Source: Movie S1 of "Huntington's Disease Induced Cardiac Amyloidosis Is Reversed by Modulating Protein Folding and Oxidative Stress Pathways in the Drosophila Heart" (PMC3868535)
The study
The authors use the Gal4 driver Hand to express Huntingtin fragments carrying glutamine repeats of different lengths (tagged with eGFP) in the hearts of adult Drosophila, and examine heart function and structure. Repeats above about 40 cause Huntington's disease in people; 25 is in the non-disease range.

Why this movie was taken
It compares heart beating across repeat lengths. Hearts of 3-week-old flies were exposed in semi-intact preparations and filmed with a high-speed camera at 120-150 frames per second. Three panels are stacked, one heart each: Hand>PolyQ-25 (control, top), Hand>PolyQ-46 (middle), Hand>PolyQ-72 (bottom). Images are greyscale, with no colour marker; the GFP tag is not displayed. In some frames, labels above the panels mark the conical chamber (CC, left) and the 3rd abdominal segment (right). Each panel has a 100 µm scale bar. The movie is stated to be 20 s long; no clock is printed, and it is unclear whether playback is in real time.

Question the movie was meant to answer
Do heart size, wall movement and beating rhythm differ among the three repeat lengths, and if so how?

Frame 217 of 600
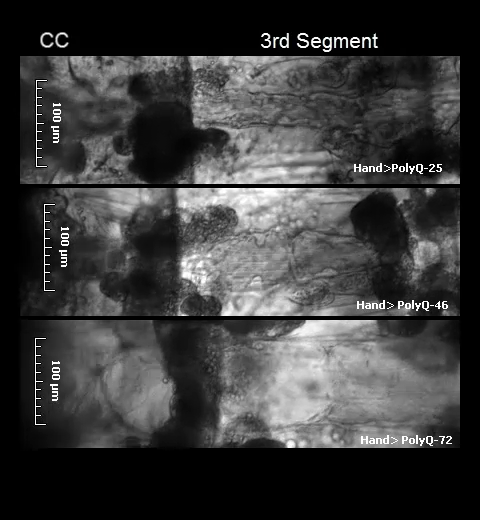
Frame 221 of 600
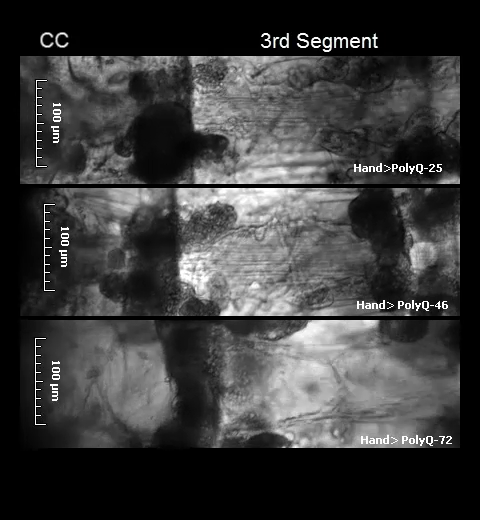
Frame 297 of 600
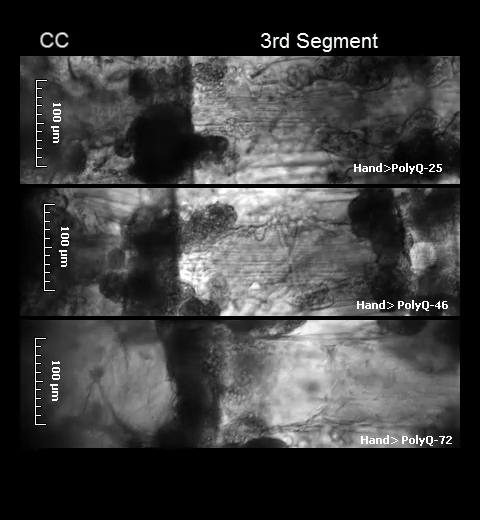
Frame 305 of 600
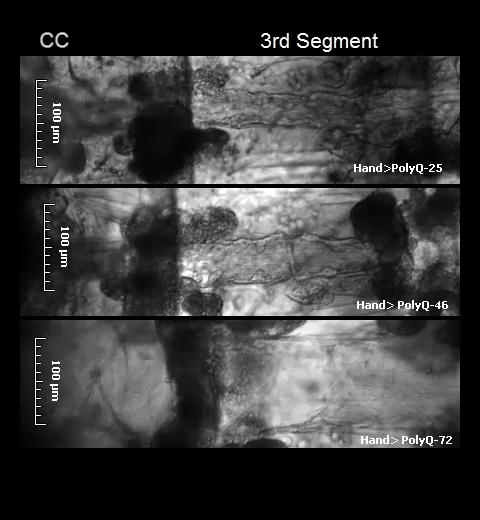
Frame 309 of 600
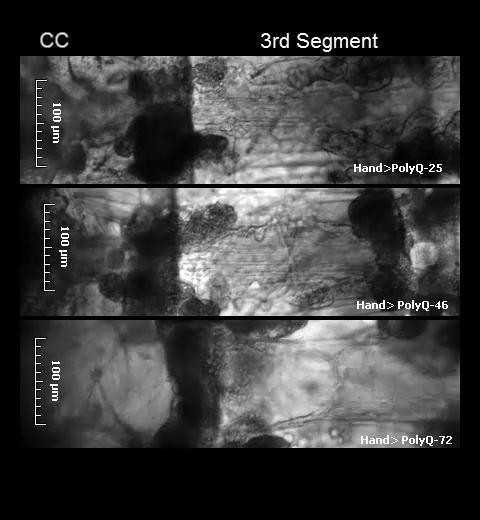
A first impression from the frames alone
Solitary segment 3 beats recur about 20 frames after a chamber beat. Seen in the notes: segment 3 contracts with the chamber open about 21 frames after a chamber beat near frame 189, about 20 frames after each of two chamber beats in frames 433-509, and about 22 frames after the one near 507. Around frames 360-385 the next segment 3 beat, this time almost together with the chamber, again comes about 20 frames after a chamber beat. A fully independent pacemaker should not keep such a narrow delay. Inference: the chamber may reset segment 3 without visibly triggering it, either by weak electrical coupling that shifts its pacemaker phase or by stretching its walls, since they bulge outward when the chamber beats alone. This would be a third option besides conduction block and independent pacemakers. Few events support it, and other chamber beats are followed by silence or by fast runs.

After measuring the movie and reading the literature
Mutant heart's two regions may share one cycle
In one of two fly hearts carrying a disease-length glutamine repeat, 4 of 8 rear-region bursts that started out of step with the front chamber began when the next front beat was due; this may be chance, and the cause was not tested.

First, what speaks against the claim. The only other PolyQ-72 heart, in Movie S2, does not show it (0 of 1): segment 3 fires seven times at scattered phases (R=0.12) and chamber timing is undisturbed, although seven beats give a weak test. In the movie heart, 4 of 8 out-of-step segment 3 bouts start 17-23 frames after a chamber beat; that is what chance gives if any window is allowed (p=0.53) and is marginal with that window fixed (p=0.08). Pacing, calcium imaging and channel blockers, which would decide the cause, cannot be done on movies.

What is seen: the heart's two regions often beat apart, and the four beats that prompted the finding are there, 21, 20, 19 and 22 frames after a chamber beat. The method detects coupling where it exists: in the PolyQ-25 and PolyQ-46 hearts segment 3 follows the chamber by 0-2 frames with one exception each. The simple count is 8 of 22 chamber beats (2.1 expected, p=0.0025; p=0.03 for any window), but half of those are segment 3 beats accompanying the next chamber beat.

The delay is not special: chamber cycles free of segment 3 beats last 19.7 +/- 2.7 frames (n=11). Of 7 long chamber intervals, 6 hold a segment 3 beat at 17-23 frames (2.05 expected, no shift as high), or 4 of 7 counting bout starts only (p=0.007). I first read this as the chamber skipping its beat, but a lone segment 3 beat at 20 frames requires a late chamber, so that part is mostly selection (p=0.08).

One reading is a shared cycle across an intermittent block. Independent pacemakers are nearly as likely: near-synchronous bouts are only suggestive (5 of 13, p=0.09), and fast runs show segment 3 generating its own beats. A chamber reset of segment 3, by stretch or current, is not excluded, but the next segment 3 beat comes 1 to 43 frames after a chamber beat. All windows were chosen after seeing one 600-frame recording.

The source paper reports arrhythmia and non-contractile regions but, in what I read, not timing between regions. Its Figure 1B probably shows this heart's segment 3 alone; Figures 2, 6, 7 and 9 give averages. Asynchronous beating in fly hearts, ascribed to partial conduction block, is already published (PMC6908436). What is left as new is a possible timing relation in one heart. Verdict: a weak new case of a known kind; mechanism untested.

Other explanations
1. Two independent pacemakers, cluster chosen after the fact: about 38%. For: out-of-step beats show no excess when any window is allowed (p=0.53); independent renewal trains give as many in 14% of runs; S3 within 0-4 frames of the chamber is only p=0.09; second heart unrelated in phase. Against: 6 of 7 long chamber intervals hold an S3 beat in the slot; interval-lengthening p=0.005.

2. S3 beats reset or suppress the chamber (the reverse of the proposal): about 11%. For: intervals lengthen around S3 beats. Against: last S3 beat to next chamber beat varies from 3 to 27 frames; lengthening around lone slot beats is partly forced by selection, p=0.08; none in S2.

3. Chamber resets S3 electrically or by stretch (first reader): about 8%. For: four delays within 19-22; if uniform in their own gaps P=0.0017, but those four were hand-picked; S3 walls bulge outward at chamber beats. Against: of 22 chamber beats the next S3 beat comes anywhere from 1 to 43 frames later, 14 of 22 outside 18-22; of 12 chamber cycles still open at 22 frames only 4 have a bout start at 18-22; absent in S2. Nothing separates stretch from electrical coupling.

4. Imaging artefact or passive pulling: under 1%. S3 beats are full wall excursions with faint passive motion in the chamber.

Direction of spread within S3 is unresolved: strip onsets differ by about a frame or less, in lone and shared beats alike.

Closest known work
Nearest: PMC6908436 (opened by keyword). About 58% of Hand>MblRNAi and 28% of Hand>Bru-3 flies (myotonic dystrophy type 1 models) show asynchronous heartbeat, with anterior and posterior segments beating at different rates, attributed to partial conduction block citing Birse 2010 (not opened). Same: regional asynchrony in adult fly heart, same driver, M-modes at two positions. Differs: other disease genes, segments A3/A4. Left as new: only the possible timing relation, S3 beats falling at one chamber cycle, in one PolyQ-72 heart; the passages read there give no beat-to-beat delays.

Others, all opened by keyword:
- PMC8623483: review restating those defects.
- PMC12900431: modulated parasystole, one cardiac pacemaker shifting another's phase. Same kind of reset; human cells and ECG.
- PMC9515499: Piezo buffers mechanical stress in the fly heart; not beat-by-beat triggering between regions.
- PMC12965717: alternating retrograde and anterograde beats, with nerves reaching the conical chamber.
- PMC5459509: sei mutants; no regional timing in passages read.

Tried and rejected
- Direction of spread along S3: about a frame or less, uninformative.
- Fixed reset of the chamber by S3: gaps 3-27 frames, rejected as a general rule.
- Longest chamber interval without S3 (24 frames) as evidence: shifts give 24 or less in 23%.
- Skipped chamber beat as an independent finding: largely forced by selecting lone S3 beats, p=0.08.
- S3 within 0-4 frames of the chamber as proof of conduction: p=0.09.
- Onset thresholds 0.3-0.5 did not change the a check results.
- First S2 onset detection found no beats because of opening black frames; redone without them.

